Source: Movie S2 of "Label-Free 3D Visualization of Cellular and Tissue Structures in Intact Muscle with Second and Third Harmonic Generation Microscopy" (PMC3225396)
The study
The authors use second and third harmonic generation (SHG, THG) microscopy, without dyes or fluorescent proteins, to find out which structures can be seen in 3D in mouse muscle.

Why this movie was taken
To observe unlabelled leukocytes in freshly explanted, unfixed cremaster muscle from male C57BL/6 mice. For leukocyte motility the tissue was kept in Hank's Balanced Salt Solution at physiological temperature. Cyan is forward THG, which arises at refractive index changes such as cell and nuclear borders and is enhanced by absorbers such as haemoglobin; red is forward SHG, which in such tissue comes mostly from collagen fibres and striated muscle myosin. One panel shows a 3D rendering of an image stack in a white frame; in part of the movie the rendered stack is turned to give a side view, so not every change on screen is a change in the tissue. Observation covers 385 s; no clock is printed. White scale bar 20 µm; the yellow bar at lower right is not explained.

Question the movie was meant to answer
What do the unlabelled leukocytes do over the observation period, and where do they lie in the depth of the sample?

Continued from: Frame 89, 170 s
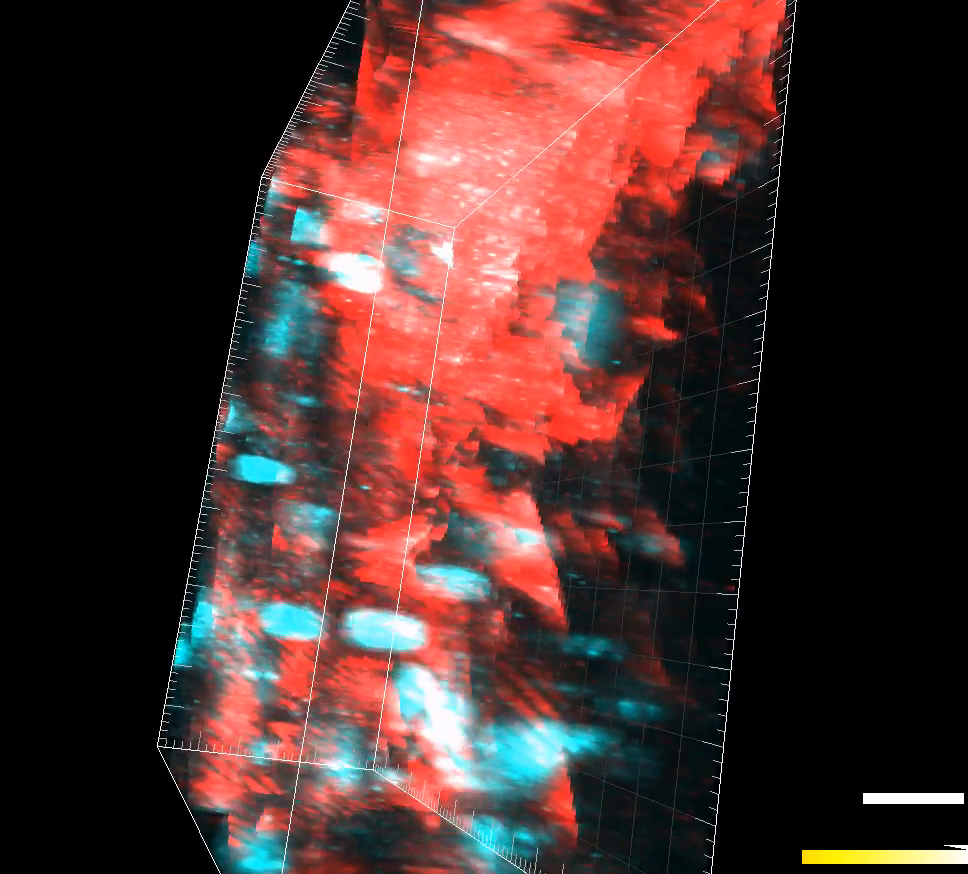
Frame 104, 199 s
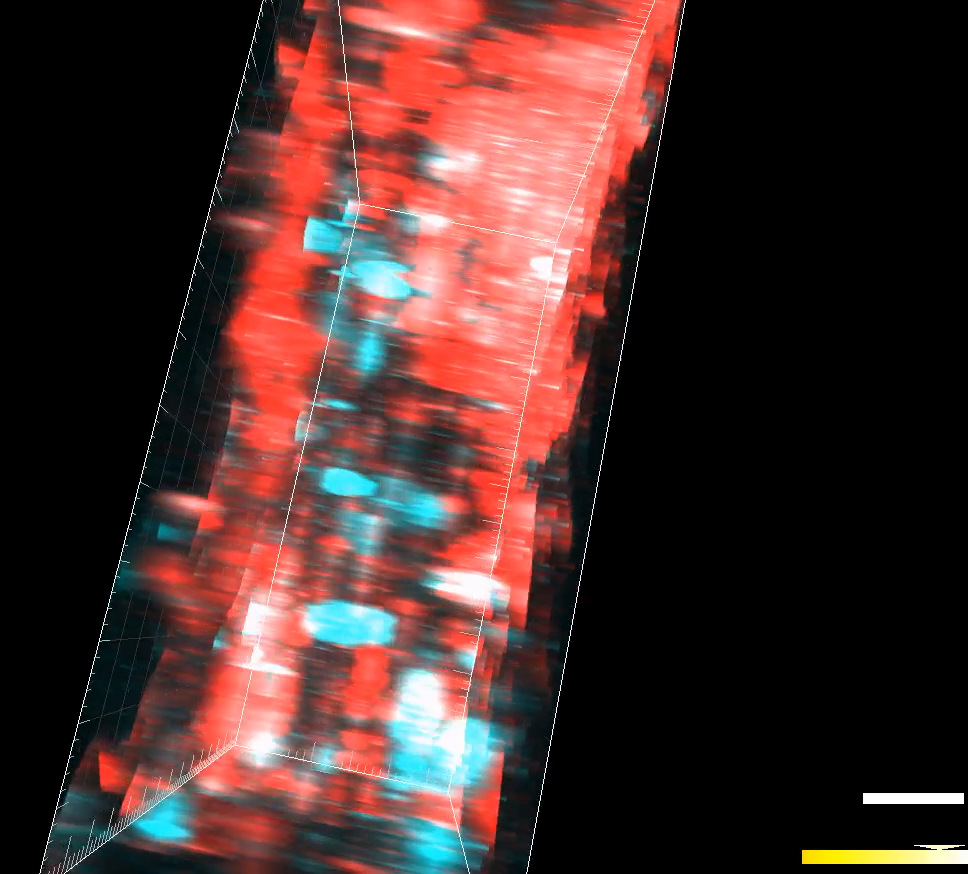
The leukocytes lie within a tissue slab roughly 55 µm deep, and the now nearly edge-on view shows them spread across much of that depth rather than lining one face. The depth follows from the frame's tick marks, taking one major division as about 10 µm as the scale bar suggests. Several cells occupy a zone of weaker SHG between the dense collagen and an SHG-rich sheet on the opposite side, probably looser connective tissue with room for cells to pass, although strong perspective makes exact depths uncertain.

Two cells beside the curved file close a gap of about 16–19 µm and overlap almost completely. They follow the turning smoothly, so this is neither fusion nor swarming; in a side view it means similar depth but different lateral positions. The file's oblique cell and its neighbour now lie within about 10 µm in depth, which weakens my 170 s argument against a small vessel.

Most cells are still stretched along depth, as axial blur predicts. A dim body near the dense collagen is instead elongated across it, so that shape may be real. One stack is held until about 195 s; then the marker on the yellow bar steps back one place, so the series seems to begin running in reverse.

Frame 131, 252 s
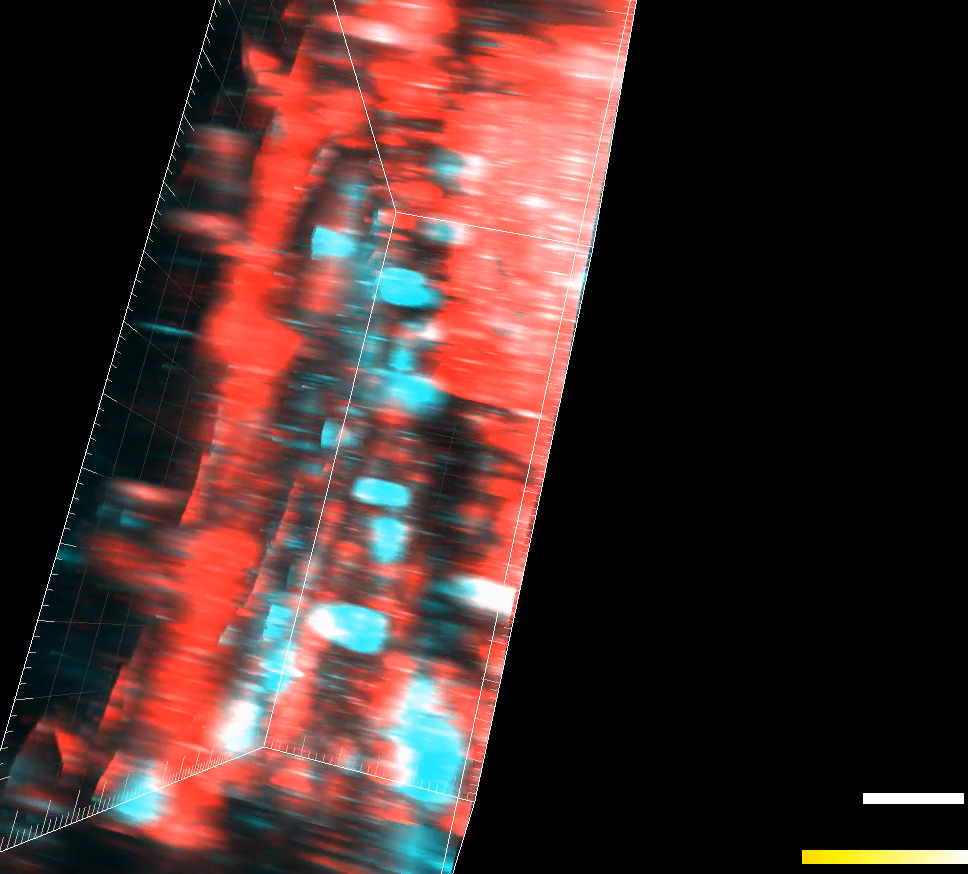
The leukocyte moving in this side view is most likely the earlier crawler retracing its path in reverse, not a cell starting a new bout. The marker on the yellow bar steps backwards stack by stack until it leaves the visible part at about 224 s, and the cell returns through the weak-SHG zone toward the dense collagen, where its crawl began. The turn also ends by about 224 s. Over the next 28 s the cell moves roughly 12 µm by the scale bar, past the compact oval cell and up to the edge of the dense SHG region, in steps that coincide with stack changes. It lies near the viewer, where perspective enlarges distances, so the true path is shorter. That oval cell and the other bodies hold still, so rotation and tissue drift cannot explain the displacement, and the side view independently confirms that only this cell moved.

In its real order, the cell left the dense collagen and travelled along the plane of the tissue, between the dense collagen and the opposite sheet. Its depth changes by perhaps only a few µm, so it probably followed a layer of looser matrix, using actin protrusion and rear contraction that are not resolved here. Nothing here identifies its type.

The THG bodies newly visible along the stack edge were uncovered as SHG cleared from in front of them, and did not migrate in.

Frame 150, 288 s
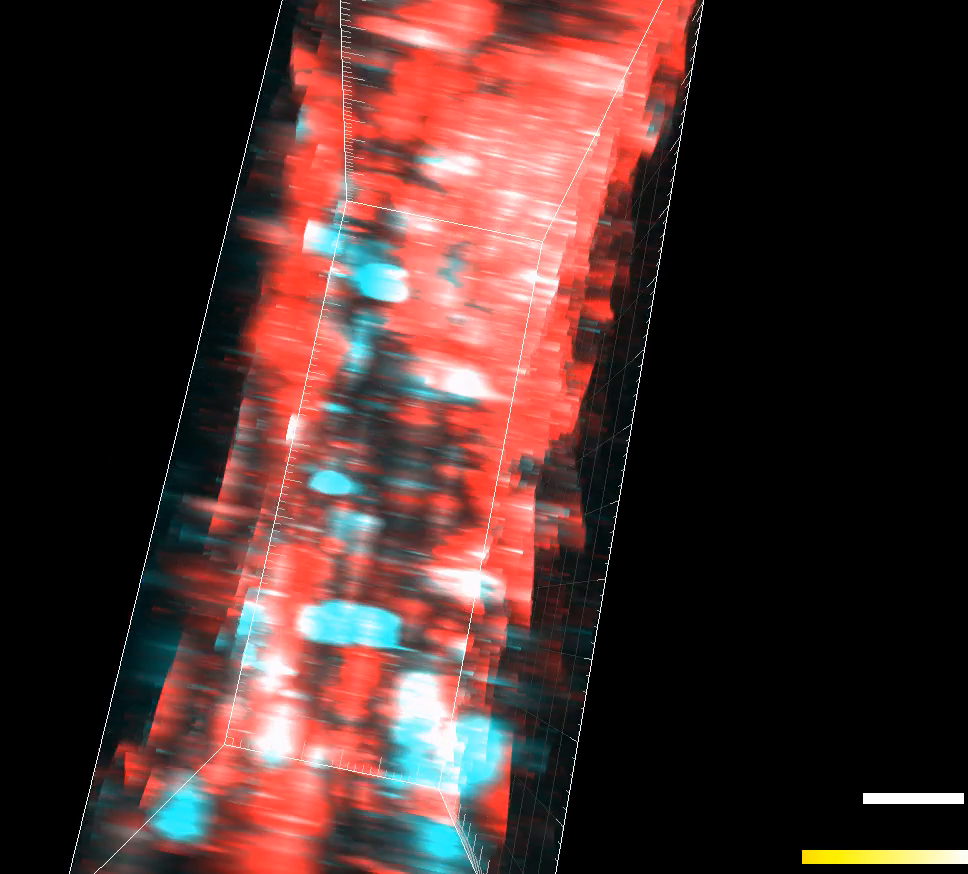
The crawling leukocyte is carried back to the edge of the dense collagen, as expected if the series is still running backwards to its start. At about 261 s one stack change moves the compact oval cell and the large cell together by about 2 µm along depth, shrinks the oval cell and turns the crawler's compact THG body into dim streaks. Cells shifting together mean that the tissue moved relative to the sampled depth, much like the resampling at 27–29 s in reverse, so the streaks do not show a cell flattening or squeezing into collagen. A tiny bright speck at the stack edge, seen in the opening stacks but absent at 0 s, returns with this jump and is gone again by about 286 s, which supports the reversed order.

The compact oval cell and the body beside it keep almost the same spacing along the tissue, so neither is crawling detectably. The second body's late dimming coincides with another stack change and probably reflects sampled depth.

The large cell lengthens from roughly 15 to 20 µm along depth and looks two-lobed, mostly after 277 s as turning quickens. Two cells lining up in projection fit better than one spreading. The THG mass near the stack edge likewise separates into parts only late, weakening any reading of it as one large cell. The leukocytes still occupy the looser middle layer.

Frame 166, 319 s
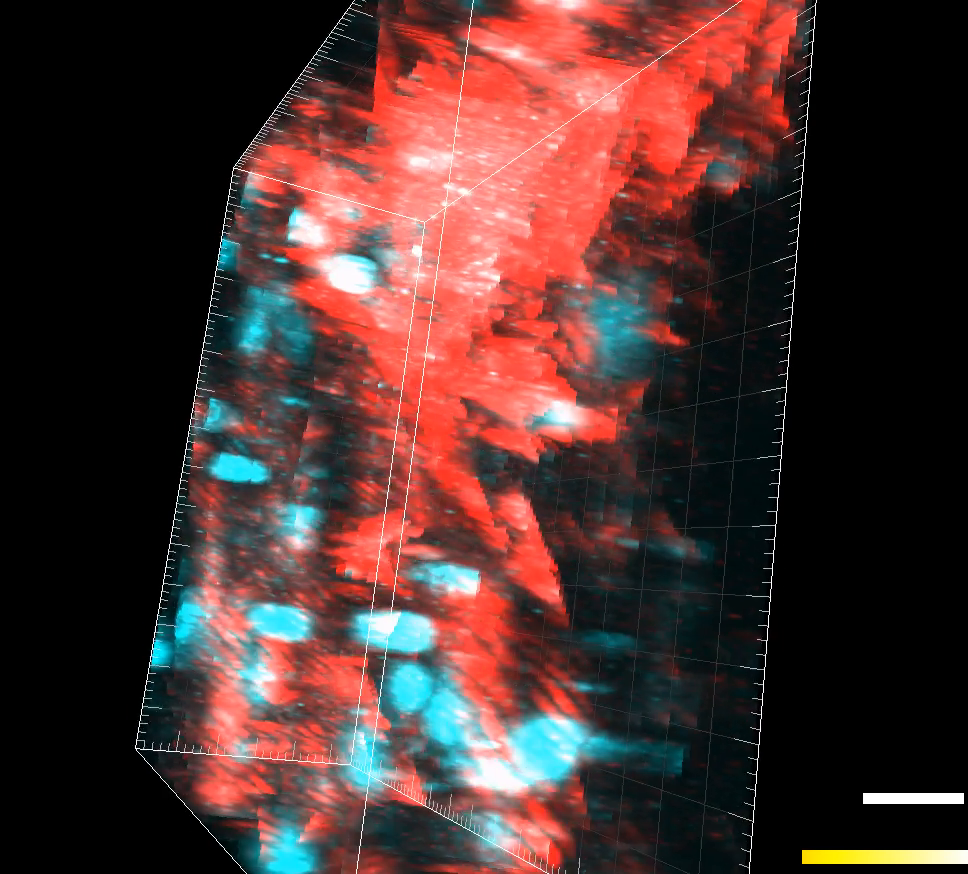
The leukocytes show no identifiable crawling here, but turning the stack back toward face-on confirms much of the depth arrangement. The large two-lobed THG body at 288 s resolves into two cells, which separate steadily to about 23 µm while staying level along the tissue. They are probably the pair that overlapped at 199 s: similar in depth but well apart laterally, so no cell was spreading or dividing.

The THG mass near the stack edge opens into several rounded cells, some about 9 µm across, in an oblique row. This fits the former curved file and again allows for cells held in a small vessel, though still without a visible wall. The compact oval cell and its neighbour keep a 9–11 µm spacing along the tissue. The neighbour brightens again within a few seconds, across the next stack changes, so a change in sampled depth fits its earlier dimming. The stacks keep advancing in jumps, with the strongest just before 319 s, like the one at 27–29 s; the series is probably running forward a second time.

A dim THG body some 16–20 µm wide emerges beside the dense collagen as SHG clears from its line of sight. It is large and diffuse for one round leukocyte, and its identity is open.

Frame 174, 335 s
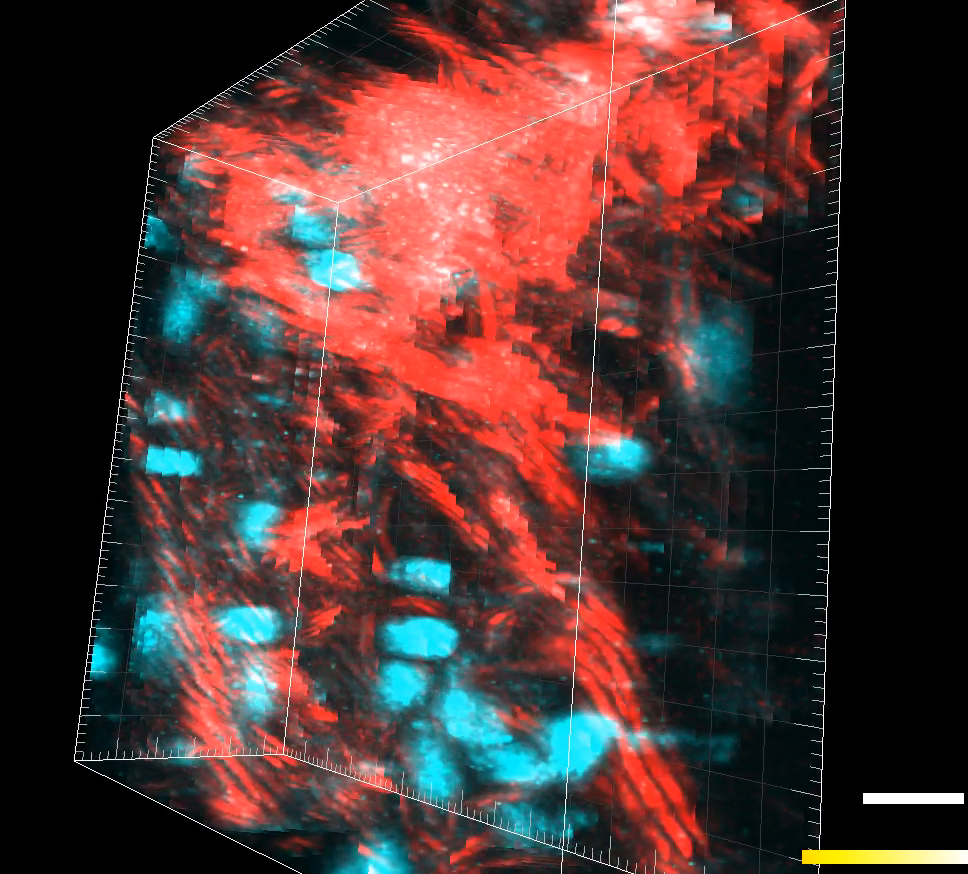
The leukocyte that now emerges at the tip of the dense collagen is probably the crawler at the beginning of its path, shown a second time. It shifts about 8 µm along the tissue in the direction it took at the start of the movie, but the diffuse body beside it shifts about 5 µm the same way, so perspective explains part of this. It is not a second motile cell. No other leukocyte shows certain crawling.

As the turn back toward face-on continues, it separates cells from collagen that had only overlapped them. The SHG bundle sweeps roughly 25–30 µm, while the large cell of the curved file moves about 7 µm. The file's cells lose their overlying SHG and the bundle resolves into wavy parallel strands, as expected for collagen, so the file lies at another depth and is not bound to it.

The two oval cells above the file shift about 3 and 6 µm in opposite directions and end up aligned, so they too sit at different depths. The pair that separated to 23 µm widens smoothly to about 35 µm, confirming its lateral spacing. The file reopens into a branching row, which keeps a small vessel possible but unproven.

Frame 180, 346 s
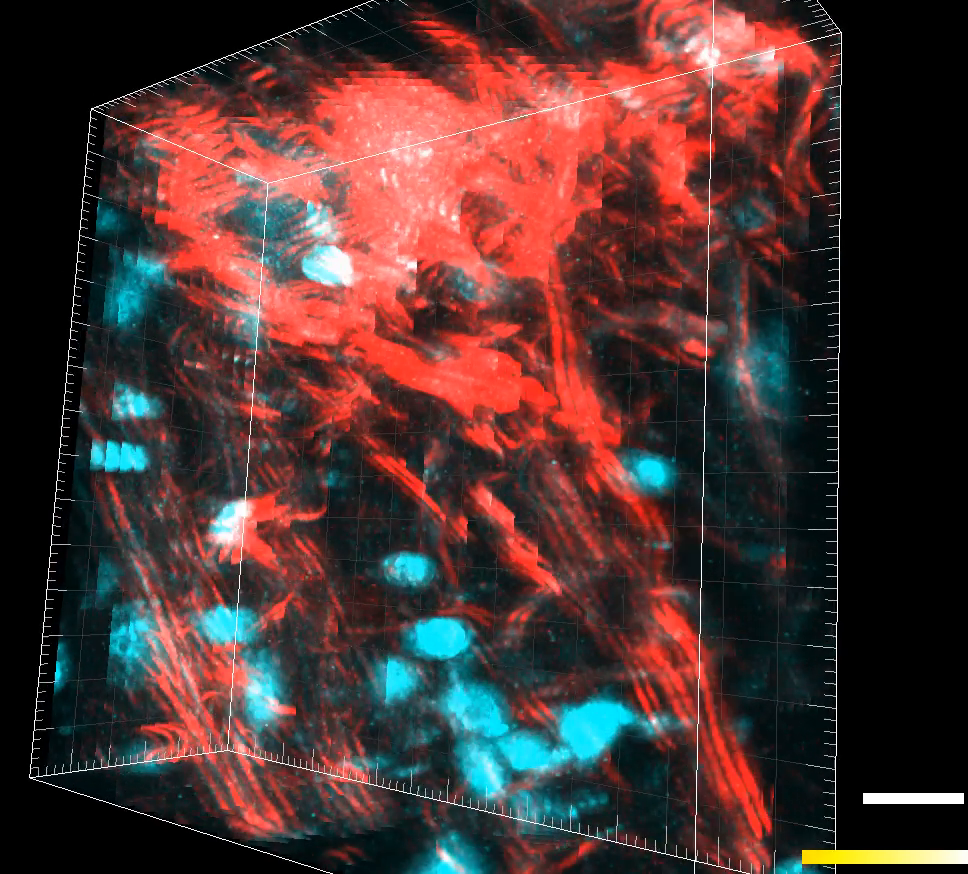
The leukocytes regain the round form they had before the turn as the view returns toward face-on. The oval cell near the dense collagen narrows from about 15 to 9 µm, and the compact cells above the curved file also narrow, so their length was mostly axial blur rather than polarisation. One of these compact cells again shows a mottled interior, compatible with nuclear or granule borders.

The cell near the dense collagen shifts by about 8 µm, mostly sideways with the turning, and the diffuse body beside it by about 10 µm the same way. The remaining few µm take the cell along the tissue, away from the dense collagen, as expected for the crawler's earlier advance shown again; this interval adds no new bout.

In the curved file, one end body slides about 10 µm while the others move only 1–3 µm, so it lies at another depth. A vessel running obliquely remains possible, but a flat chain does not fit. The forked collagen again overlaps its neighbouring cell, whose new SHG signal therefore comes from fibres in the line of sight, not from the cell.

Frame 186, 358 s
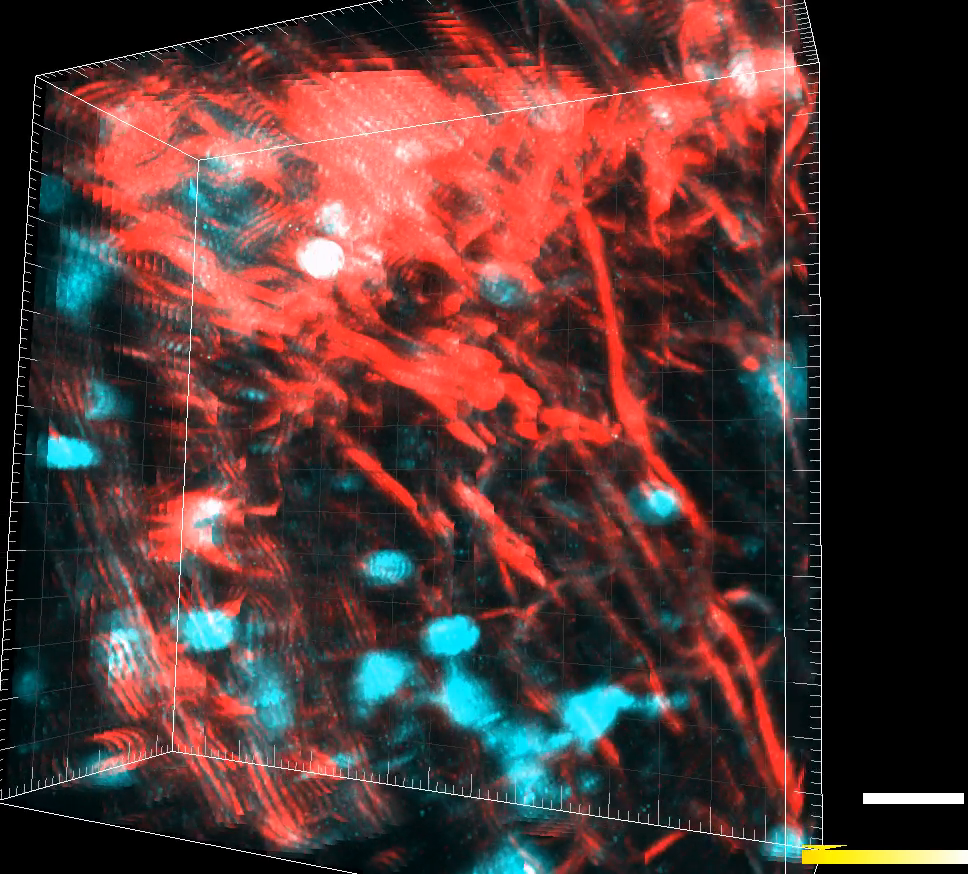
The leukocyte beside the long collagen fibre repeats its earlier crawl while the rest of the system returns toward its face-on arrangement. It shifts about 6 µm, mostly along the fibre and in small steps, whereas the turning view shifts its neighbours smoothly. The same stacks were first shown at about 60–71 s, when the cell advanced about 3 µm, so perspective explains the rest; the diffuse body nearby shifts about 4 µm the same way. This is the one crawler again, not a second cell.

The fibre sweeps across this cell and emerges on its other side. Its bright overlap near 352 s was therefore projection, with no evidence that the fibre guides the cell.

The cell at the dense collagen rounds to about 9 µm, again supporting axial blur over repolarisation. The compact and mottled cells separate smoothly from about 15 to 20 µm, as expected for different depths. The file still branches, without a visible vessel wall.

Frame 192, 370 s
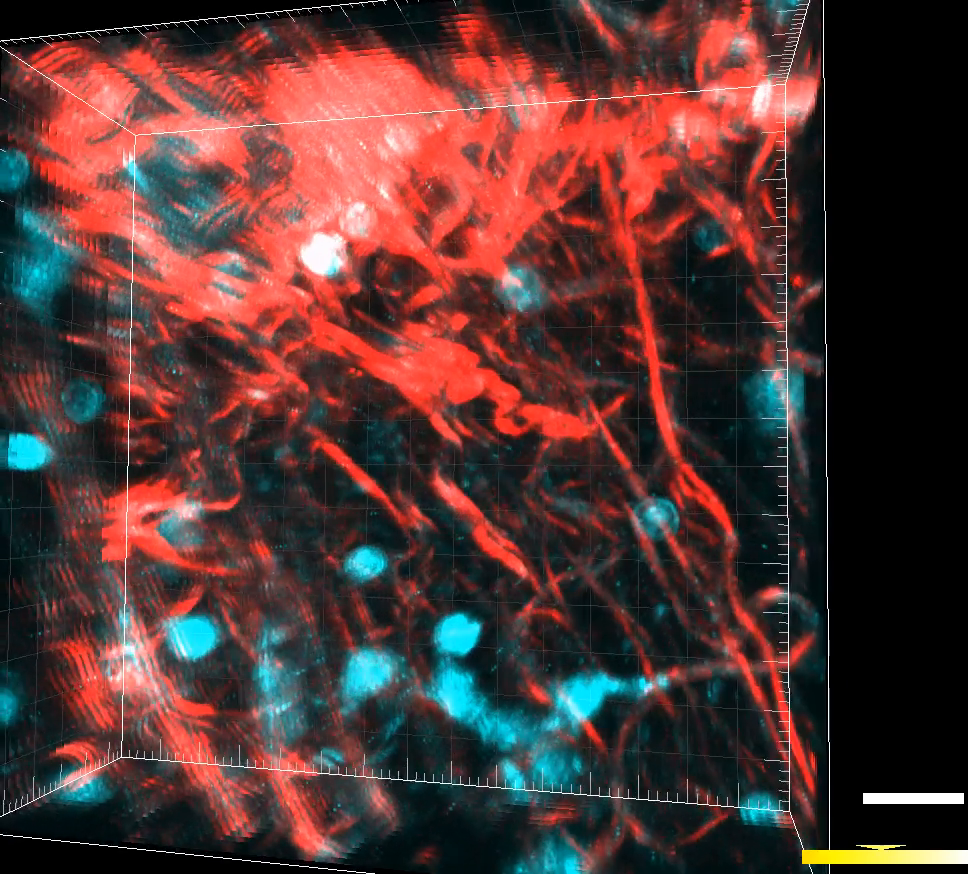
The leukocyte beside the long collagen fibre continues the repeat of its crawl. It advances about 2–3 µm along the fibre's direction in two steps that coincide with jumps of the marker on the yellow bar, now back where it stood at about 71–79 s. Between jumps the cell hardly moves while the fibre keeps sweeping sideways, so the steps are real motion of the cell between stacks, seen from a new angle. At the second jump its small bright body becomes a dimmer, rimmed cell about 9 µm across, the same change that appeared at 79 s while the cell was advancing. A second look at one event does not tell relaxed contractility from a change of depth.

Other leukocytes show no clear crawling. The compact and mottled cells separate smoothly from about 20 to 23 µm, and two cells in the dense collagen draw apart, as expected at different depths. The forked collagen slides aside and uncovers its neighbouring cell, again showing they were not attached.

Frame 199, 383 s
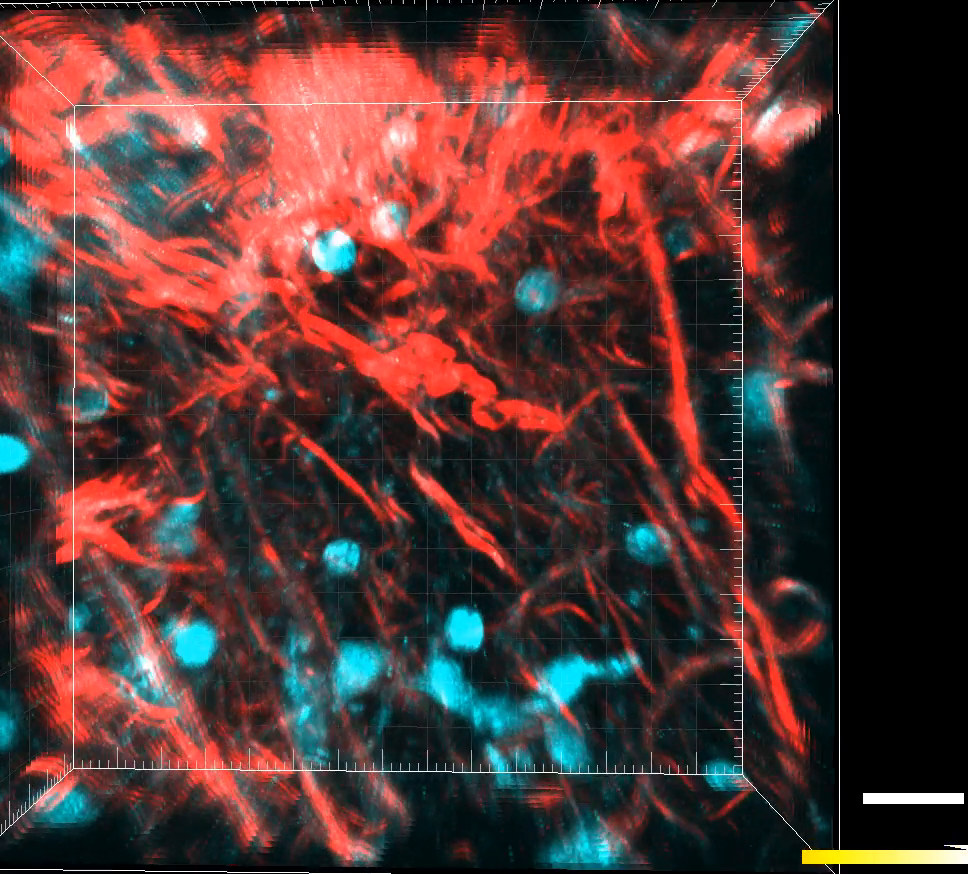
The leukocyte beside the long collagen fibre completes the repeat of its crawl. It covers about 5 µm in the same general direction, in steps with the marker on the yellow bar, which passes through the positions it held at about 79–95 s. The neighbouring file of cells shifts about 4–5 µm mostly the other way with the turning view, so rotation alone does not explain the advance. The cell goes on moving after becoming a rimmed disc and ends as a more filled, slightly oval body, so rounding did not mark a stop. Actin protrusion and rear contraction probably drive it, though depth change could also alter its outline.

Other leukocytes show no clear crawling. The cell at the dense collagen loses overlying SHG, and the compact and mottled cells separate smoothly to about 28 µm, as expected at different depths. A round cell between them and the collagen strands now shows distinct internal bright patches, compatible with nuclear or granule borders. Overall, one cell crawls, while most sit immobile at several depths in loose matrix.

